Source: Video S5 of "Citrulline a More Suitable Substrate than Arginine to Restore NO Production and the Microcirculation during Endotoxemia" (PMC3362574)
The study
The authors infuse male C57/Bl6 mice intravenously for 18 hours with bacterial endotoxin (LPS) or sterile saline, adding citrulline, arginine or alanine (the placebo amino acid) during the last 6 hours. They then examine small-vessel blood flow in the jejunum, amino-acid levels, nitric oxide production and nitric oxide synthase proteins.

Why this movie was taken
It is the example from the group given saline plus L-citrulline, without endotoxin, to see what citrulline does under physiological conditions. After the infusion the mouse was anaesthetised, a jejunal segment was brought out and cut open lengthwise, and the villi of the mucosa were filmed live with a sidestream dark-field (SDF) imager held on a stand. It is a single greyscale view with no fluorescent marker; in SDF imaging, haemoglobin in red blood cells absorbs the light, so blood-filled vessels look dark. The file has 90 frames; frame interval and scale are not given.

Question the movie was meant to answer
In a mouse given citrulline without endotoxin, how is blood flow distributed among the small and larger vessels of the jejunal villi, and how steady is it over time?

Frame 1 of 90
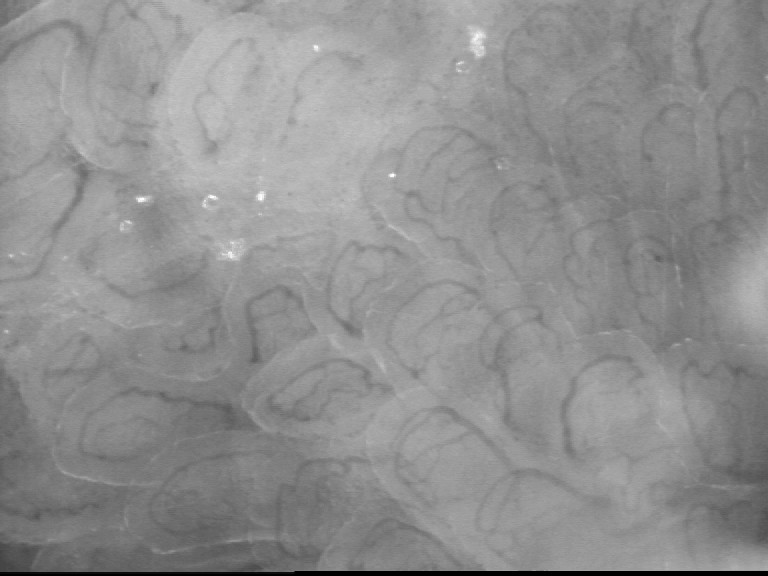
The villi of the opened jejunum are perfused organs in miniature, and most here hold blood. Each tongue-shaped villus has a pale, vessel-free rim, the absorptive epithelium, around a lamina propria whose vessels look dark where haemoglobin absorbs the light. In mouse villi generally, an arteriole climbs toward the tip and feeds a capillary net just under the epithelium, which drains into a venule; this net delivers oxygen and carries away absorbed nutrients. Here thicker vessels arch along the villus margin, with finer branches crossing between them. Arterioles and venules cannot be told apart without seeing which way the blood runs.

Arteriolar tone sets how much blood enters each villus, and nitric oxide from endothelial synthase relaxes it. Cells recycle citrulline into arginine, that enzyme's substrate, so the experiment asks whether extra citrulline alters villus perfusion when no endotoxin is disturbing it.

At this moment, red cells fill nearly continuous arcades in many neighbouring villi, which argues against widespread loss of filled vessels. Some fine branches fade or break up, perhaps because they hold few red cells or lie below the focal plane. Filling is not flow, however: stagnant blood would look equally dark, so speed and steadiness must come from later frames.

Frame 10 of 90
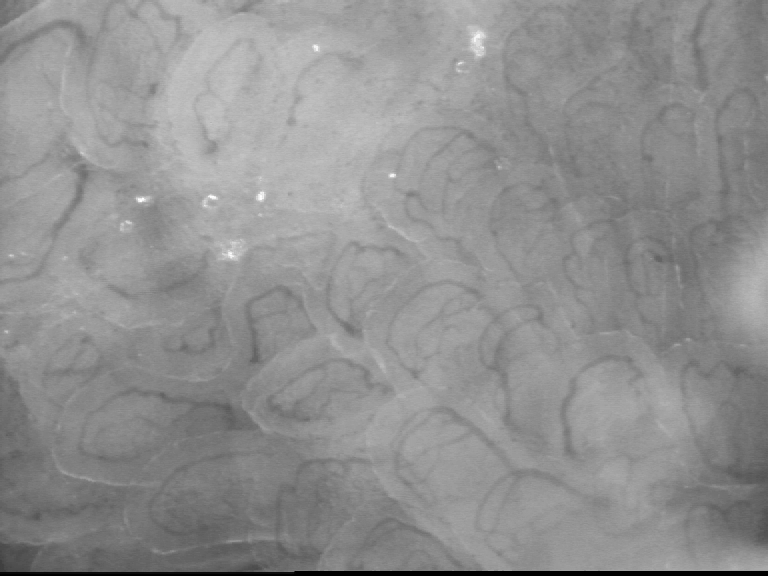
Blood is moving through the villi, because short plasma gaps travel along several vessels while the arcades keep their calibre. In the villus next to the large broad-rimmed one, a pale stretch enters the fine vessel along the facing flank in the first two frames and runs down it to a dark end by frame 4, with red cells closing in behind. Over frames 2–4 a second gap crosses the outer arcade of the central villus, from its flank over the crest. At frames 9–10 a third runs through the curved vessel in the villus beside the debris, from its shadowed limb toward the bend.

A gap that shifts in order along one vessel, with dark columns ahead and behind, is best explained by red cells and plasma flowing past; the tissue around it stays still. Wider vessels carry enough cells abreast to hide most gaps, so they look continuous. No villus empties or newly fills, and there is no sign of arterioles closing or opening. Vasomotion in other microvascular beds usually takes seconds or longer, and the frame spacing here is unknown.

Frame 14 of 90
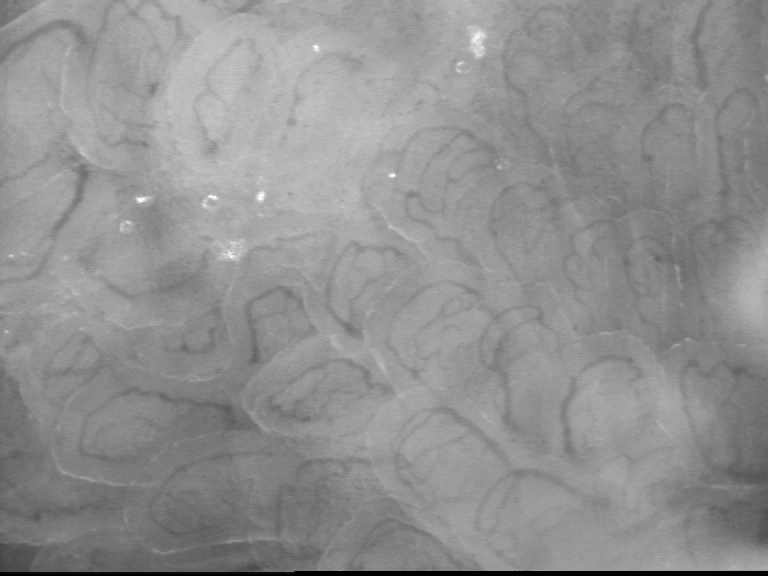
Red cells keep flowing in the villi, and the thicker arcades hold their calibre, so arteriolar tone has probably not shifted enough to redirect blood. In the curved vessel beside the debris, the plasma gap that came from the shadowed limb has passed the bend, crosses the opposite limb within a frame, and is followed by a full column. At the end of the stretch another gap moves along the outer arcade of the central villus, from its flank toward the crest, in the same direction as the earlier one there. Two gaps taking the same course suggest a constant flow direction in that arcade.

The small capillary loop under the tip of the central villus stays open and holds red cells throughout; its contrast changes little beyond frame-to-frame noise, so there is no recruitment of closed capillaries.

In the next villus, two arches near the tip converge on one thicker vessel running toward the base. Such a trunk could be a venule collecting from the capillary net or an arteriole feeding it; no gap passes through it here to decide.

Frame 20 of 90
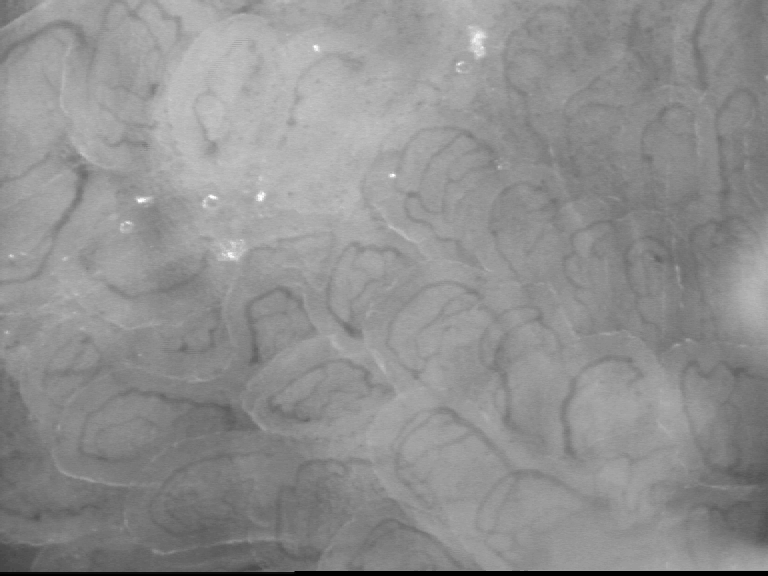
Red cells begin to leave one capillary arch as a long plasma gap enters it. In the large broad-rimmed villus, the arch near the villus edge loses its column at its far end around frames 18–19, and by frame 20 the pale stretch covers most of the arch, while the small loop and stem beyond it are still filled. The gap's front advances toward the loop, so this arch probably feeds it.

Elsewhere, the gap in the central villus's outer arcade passes its crest by frame 15. In a villus at the far side of the field, a gap runs down a marginal vessel toward the base over frames 16–19. The villi themselves stay nearly still, so these changes belong to the blood rather than to focus or tissue sway.

The thick vessel running down the villus beside the debris and the marginal arcades of its neighbours keep their calibre and filling. Arteriolar tone looks stable, so these gaps need only uneven red-cell traffic. The steadiness cannot be credited to citrulline from this animal alone.

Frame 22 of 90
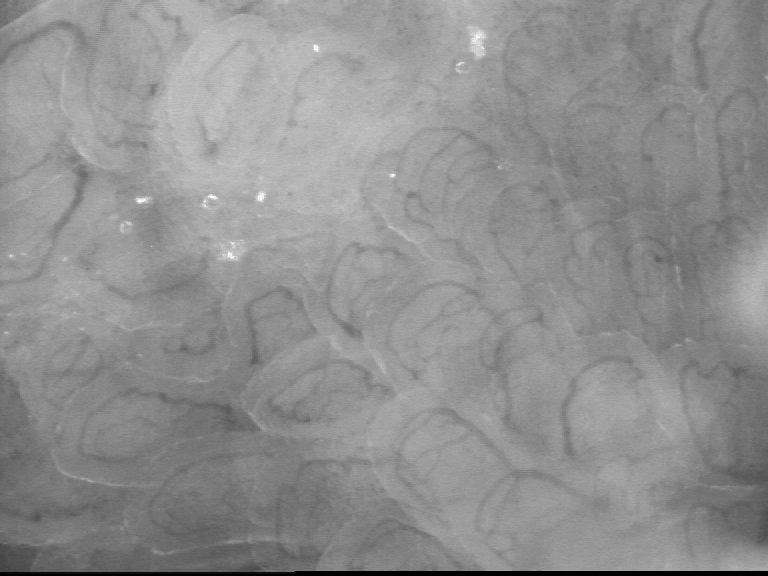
A plasma gap flows down the arch of the broad-rimmed villus and into its small capillary loop. At first the loop still has its ring and stem but the arch leading to it is nearly empty. Over the next two frames red cells refill the arch from its far end, while the pale stretch moves on past the fork and clears the loop's crown and upper near limb. The stem and the lower parts of the limbs still hold cells that entered earlier. The order is therefore arch, fork, loop, which gives the flow direction: from the arch into the loop and toward the stem. Cells are not being shifted from one parallel branch to another; the two vessels are in series.

Gaps also pass through vessels of the adjacent villus in these frames, while the thick trunks and marginal arcades keep their calibre and filling. The villus stays in place as this happens, so tilt or focus cannot explain it. Brief, local red-cell gaps of this kind need no change in arteriolar supply.

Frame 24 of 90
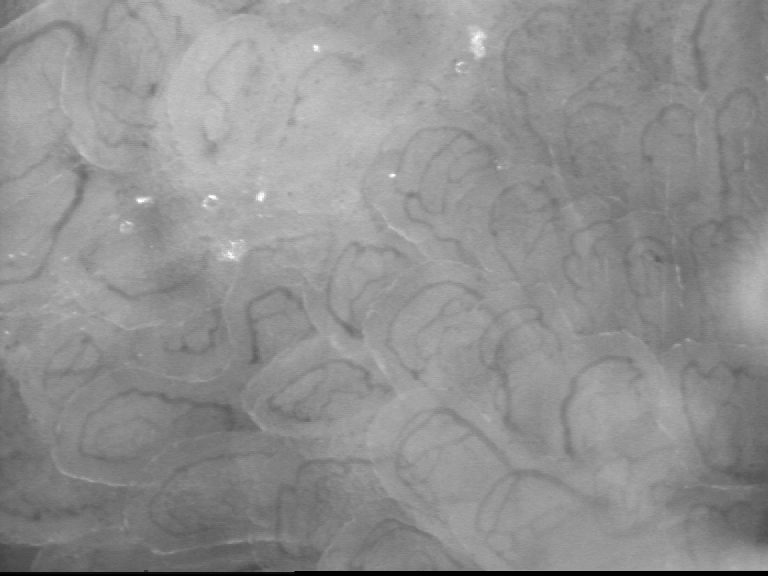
The plasma gap in the broad-rimmed villus has reached the small loop and slows there, while red cells follow behind it. The arch near the villus edge is now filled up to the fork, but the loop's crown is missing one frame after the last note, and at the end the upper part of the near limb is still pale. The far limb and the stem keep some cells, so the ring is only partly outlined. In the arch the gap covered several vessel widths per frame; in the loop it moves nearer two. A slowdown is expected where one vessel splits its flow between two limbs, though their width and depth could contribute.

Both limbs run into the stem, which lies downstream of the loop and probably collects its blood. In the adjacent villus a new gap starts down the flank vessel facing the broad rim, following the same course as the first one there. Trunks and marginal arcades keep their calibre and filling, so arteriolar supply shows no visible change.

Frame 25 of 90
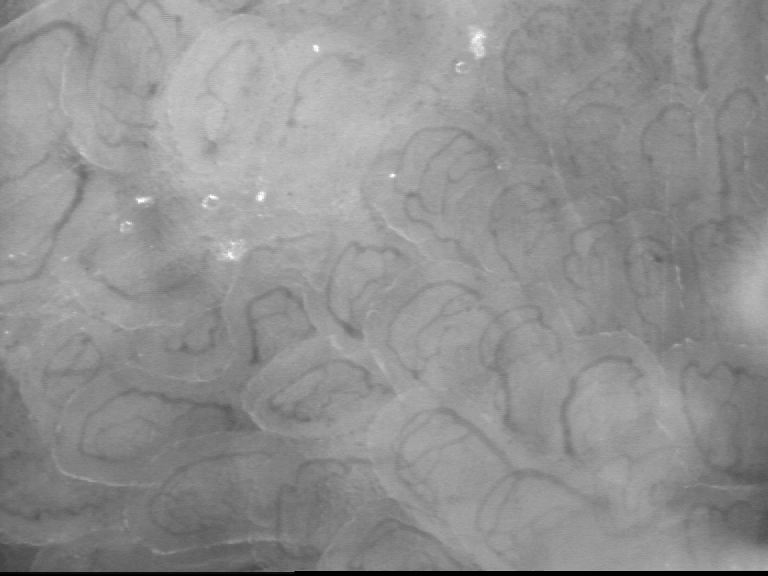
A plasma gap enters the curved vessel beside the debris and runs toward its bend. One frame ago the bend and most of the column were dark and only the far end of the shadowed limb was weakening; now the stretch of that limb just before the bend is pale, while the column on the other side of the bend stays dark. This is the course taken by the earlier gap in this vessel, so blood probably runs from the shadowed limb around the bend. The combing arises because the two halves of a frame catch the gap at successive positions.

In the broad-rimmed villus, red cells have refilled the arch and reach the loop's crown again, but the near limb is still empty as the gap drains toward the stem. In the adjacent villus, a gap moves down the flank vessel at the same time. These vessels belong to different villi, which stay in place, so several streams are carrying uneven red-cell traffic. The thick trunk and marginal arcades keep their calibre, giving no sign of altered arteriolar supply.

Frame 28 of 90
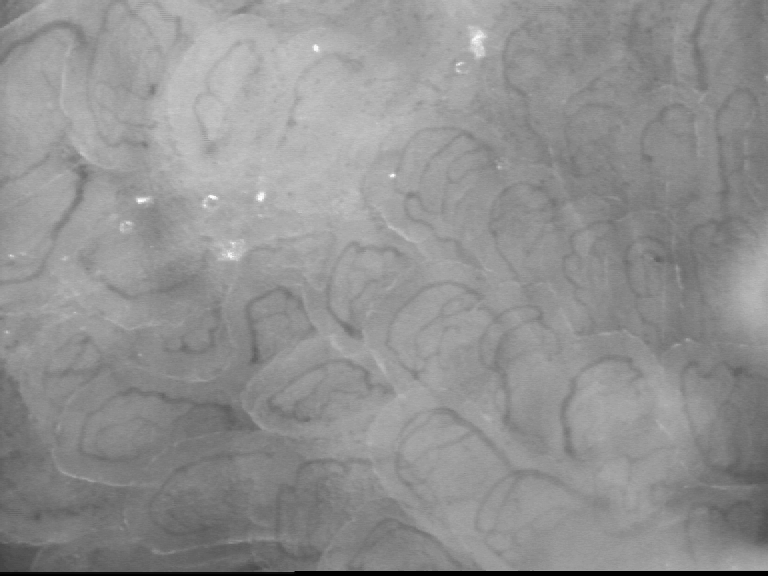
Red cells refill both vessels as their plasma gaps move on. In the curved vessel beside the debris, the gap crosses to the limb beyond the bend by frames 26–27 and is gone by the end, leaving a continuous column. In the broad-rimmed villus, red cells advance down the near limb of the small loop from crown to stem over these frames, and the gap leaves through the stem at the end. That long gap took about ten frames to travel from the arch through the loop, whereas the one in the curved vessel crossed in about three, so neighbouring villus vessels carry blood at clearly different speeds.

The far limb of the loop stayed partly filled while the near limb emptied, as happens where capillary forks divide red cells unequally. In a villus on the opposite side of the field, another gap passes along a marginal vessel.

The thick trunk and marginal arcades keep their calibre and filling, so fluctuations remain brief and confined to small branches, without visible change in arteriolar supply.

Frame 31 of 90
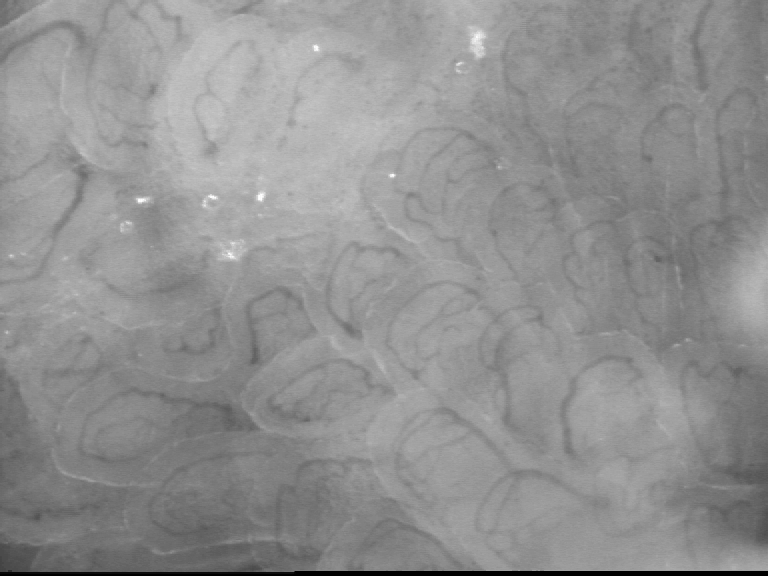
Plasma gaps keep travelling through small vessels while the villi hold their overall blood distribution. In the villus beside the broad-rimmed one, a new gap runs down the facing flank vessel from frame 28 to 30, the same direction as before. In the curved vessel beside the debris, the column is full at first, but by the end another gap has entered the shadowed limb and is reaching the bend. Repeated passes in one direction show that these vessels carry steady through-flow rather than blood rocking to and fro.

In the broad-rimmed villus, both limbs and the stem of the small loop are filled again, so the loop stayed open while its gap went through. A fine vessel that becomes clearer in the adjacent villus is probably refilling behind its gap, since the tissue around it does not move.

The nearby thick trunk and the marginal arcades hold their calibre, so arteriolar tone probably stays steady.

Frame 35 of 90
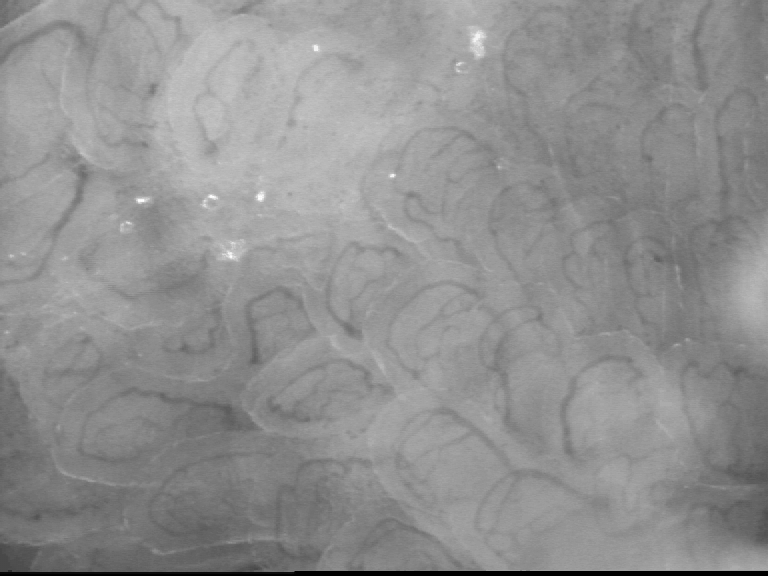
Blood keeps flowing through the curved vessel beside the debris, with two plasma gaps in quick succession. The first is at the bend at the start and has gone two frames later, when the column is sharp and continuous; the second has entered the shadowed limb by the end and is approaching the bend. Both move from the shadowed limb toward the opposite limb, as before. Such quick reversals of filling fit changing red-cell content rather than arteriolar constriction, which would narrow the vessel more gradually.

In the villus just above the central one, a slower gap begins to climb one of the inner arches around frames 33–35, while the outer arch beside it stays dark. Parallel branches in one villus can therefore differ in red-cell content at the same moment.

The small loop in the broad-rimmed villus keeps both limbs and its stem filled. The thick trunk and marginal arcades hold their calibre, giving no sign that arterioles are redirecting blood between villi.

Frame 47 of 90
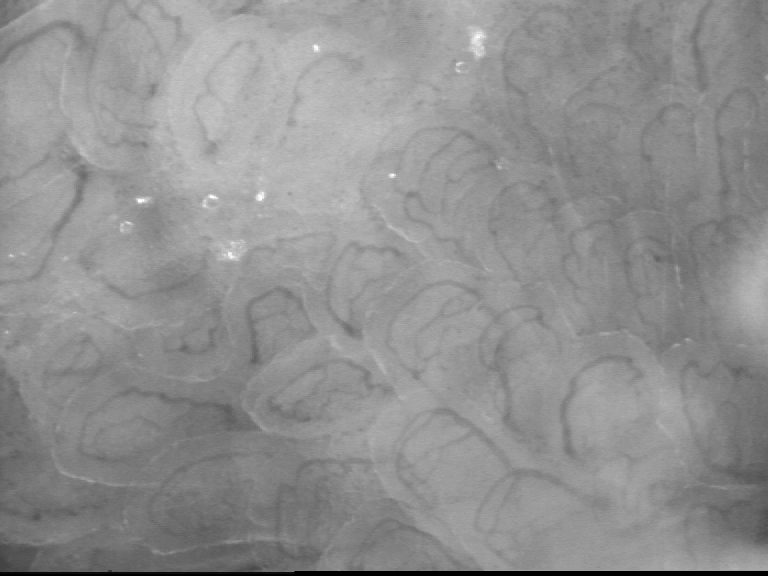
The villi hold the same blood distribution through the longest stretch followed so far, and flow through them goes on: trunks and marginal arcades keep their calibre, and no villus empties or newly fills. Arteriolar supply has therefore probably stayed steady, with no sign of vasomotion strong enough to redirect blood, though a slow cycle could outlast the clip.

The curved vessel beside the debris starts with a plasma gap that moves from the bend into the opposite limb and is gone by about frame 37; from then on its column is unbroken. In the villus above the central one, the gap in an inner arch climbs to the dark junction where the arches meet and leaves by frames 38–39, with red cells filling in behind it. That junction lies downstream, so it probably collects from these arches. After this few gaps pass, so red-cell traffic is more even.

The small loop in the broad-rimmed villus and the fine capillaries of the central villus stay filled, with no recruitment of closed vessels.

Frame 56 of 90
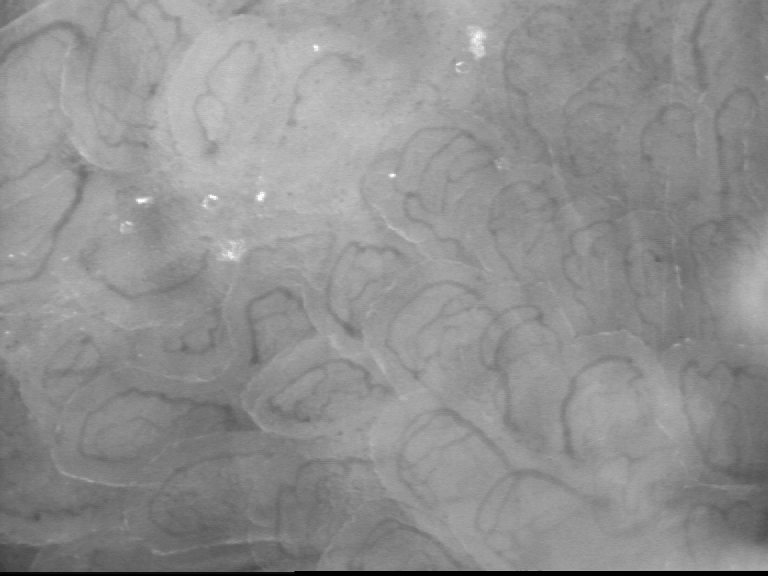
The villi keep their supply and drainage pattern, with no redistribution of blood over this stretch. In the villus where two arches near the tip converge on a thick trunk, both arches and the trunk stay filled at the same calibre, as does the heavy marginal arcade of the next villus. Strong arteriolar constriction or dilation would be expected to change the filling of such vessels, so tone has probably held steady.

Red-cell traffic is fairly even at first. Around frames 53–56, small plasma gaps pass through two villi on the far side of the field: one climbs a marginal vessel and goes over the crest, and the other runs down a margin toward the base, as an earlier gap did in that vessel. Flow therefore continues, with its direction unchanged there.

In the central villus, the fine loop under the tip stays filled, with variation little larger than frame noise. The small loop in the broad-rimmed villus also has both limbs and its stem filled, so these capillaries remain open.

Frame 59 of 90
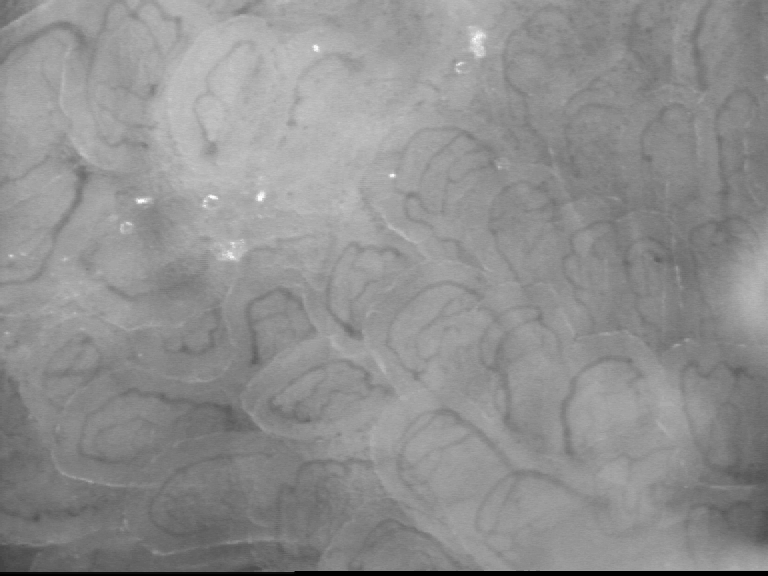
Another plasma gap enters the curved vessel beside the debris. The limb rising from the bend toward the shadow is a distinct dark line one frame after the last note; around frames 58–59 its sharp line disappears from the far end toward the bend, leaving only the diffuse shadow that lies there in every frame. The bend and the opposite limb still hold red cells that entered earlier. This is the same starting point and order as the gaps that passed before, so red cells have briefly thinned out while the channel stays open. The villus itself does not sway or tilt: its edge and the shadow stay in place as the line fades.

Fine combing at the front of the gap arises because the two halves of a frame catch it at successive positions.

The neighbouring angular arch and the thick trunks hold their calibre and filling, so arteriolar supply shows no change. Uneven entry of red cells upstream probably makes these gaps; no feeding branch can be seen to confirm it.

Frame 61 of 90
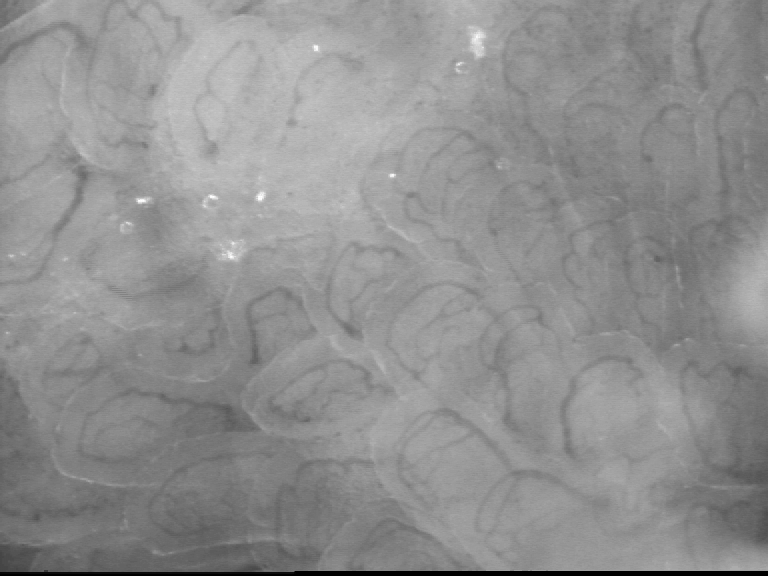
The plasma gap in the curved vessel beside the debris travels around the bend. At first it lies in the shadowed limb; by frames 60–61 the bend and the start of the opposite limb are pale and combed, while red cells have refilled the shadowed limb behind it as a dark band. A second, weaker gap then begins at the far end of that limb. The order along the vessel, with the villus edge and debris fixed, shows blood flowing from the shadowed limb to the opposite limb and argues against a twitch of the villus.

A thick arcade also carries a gap now. In the villus at the corner of the field, above the thick trunk, a paler stretch moves along the heavy arch over frames 59–61. It lightens the vessel without emptying it, as expected where several cells run abreast, and shows that flow is not confined to capillaries.

The central villus keeps its fine loop filled, and the trunks and marginal arcades keep their calibre, consistent with steady arteriolar supply.

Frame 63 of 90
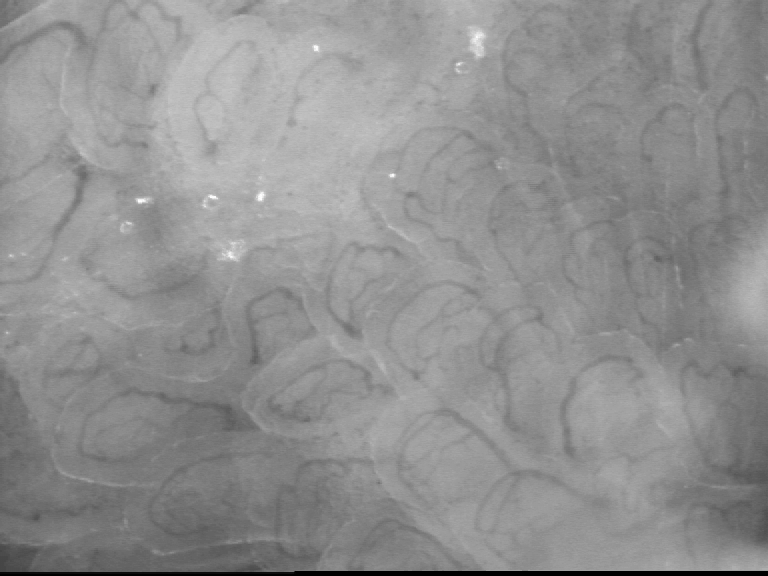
Red cells restore the column in the curved vessel beside the debris as the gaps move on. The bend, broken at first, is a dark line again one frame later because cells from the shadowed limb have advanced into it. The second, weaker gap follows over frames 61–63: it lightens the shadowed limb, passes the bend and lies as slight combing in the opposite limb at the end, with a nearly continuous column behind. Two gaps a couple of frames apart, moving the same way at similar speed, fit steady flow carrying unevenly spaced red cells. The channel therefore stayed open, and nothing suggests the villus moved and returned.

The small loop in the broad-rimmed villus keeps its ring and stem filled. The nearby thick trunk and the marginal arcades hold their calibre and filling, so arteriolar supply probably stays steady while red-cell traffic in single branches comes and goes.

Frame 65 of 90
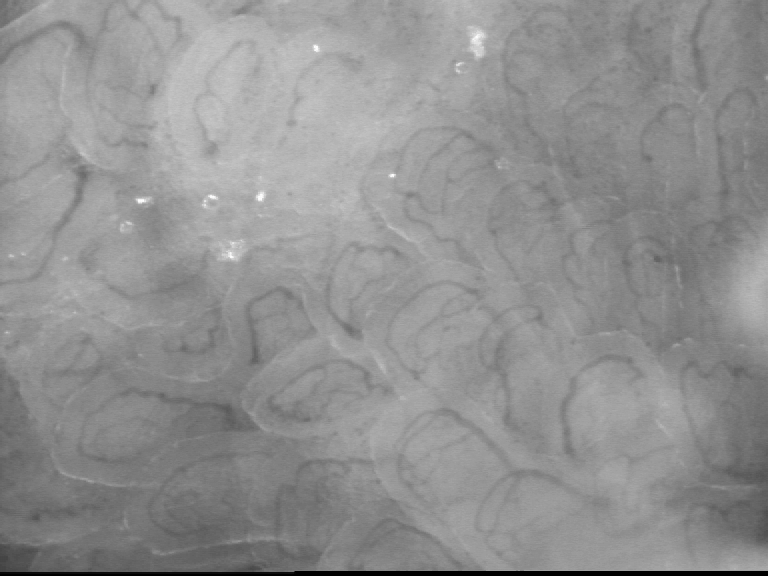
The villi keep their blood distribution over these two frames, with no sign that arterioles are redirecting supply. In the villus just above the central one, red cells outline several roughly parallel arches that branch beneath the epithelium, and the winding vessel along its flank stays continuous toward the base. Several filled paths side by side probably let blood reach the absorptive surface even when one branch carries few cells, as one inner arch briefly did earlier while the outer arch stayed filled.

Plasma gaps now pass through villi beyond it. In one, a short segment near the tip is broken by combing at first and filled by the end. In the next, a gap climbs the marginal vessel and starts over the crest, so blood there rises along that side. The tissue does not shift with them, so these are moving blood rather than focus.

The small loop under the central villus's tip stays filled. The trunks and marginal arcades hold their calibre, which supports steady arteriolar tone.

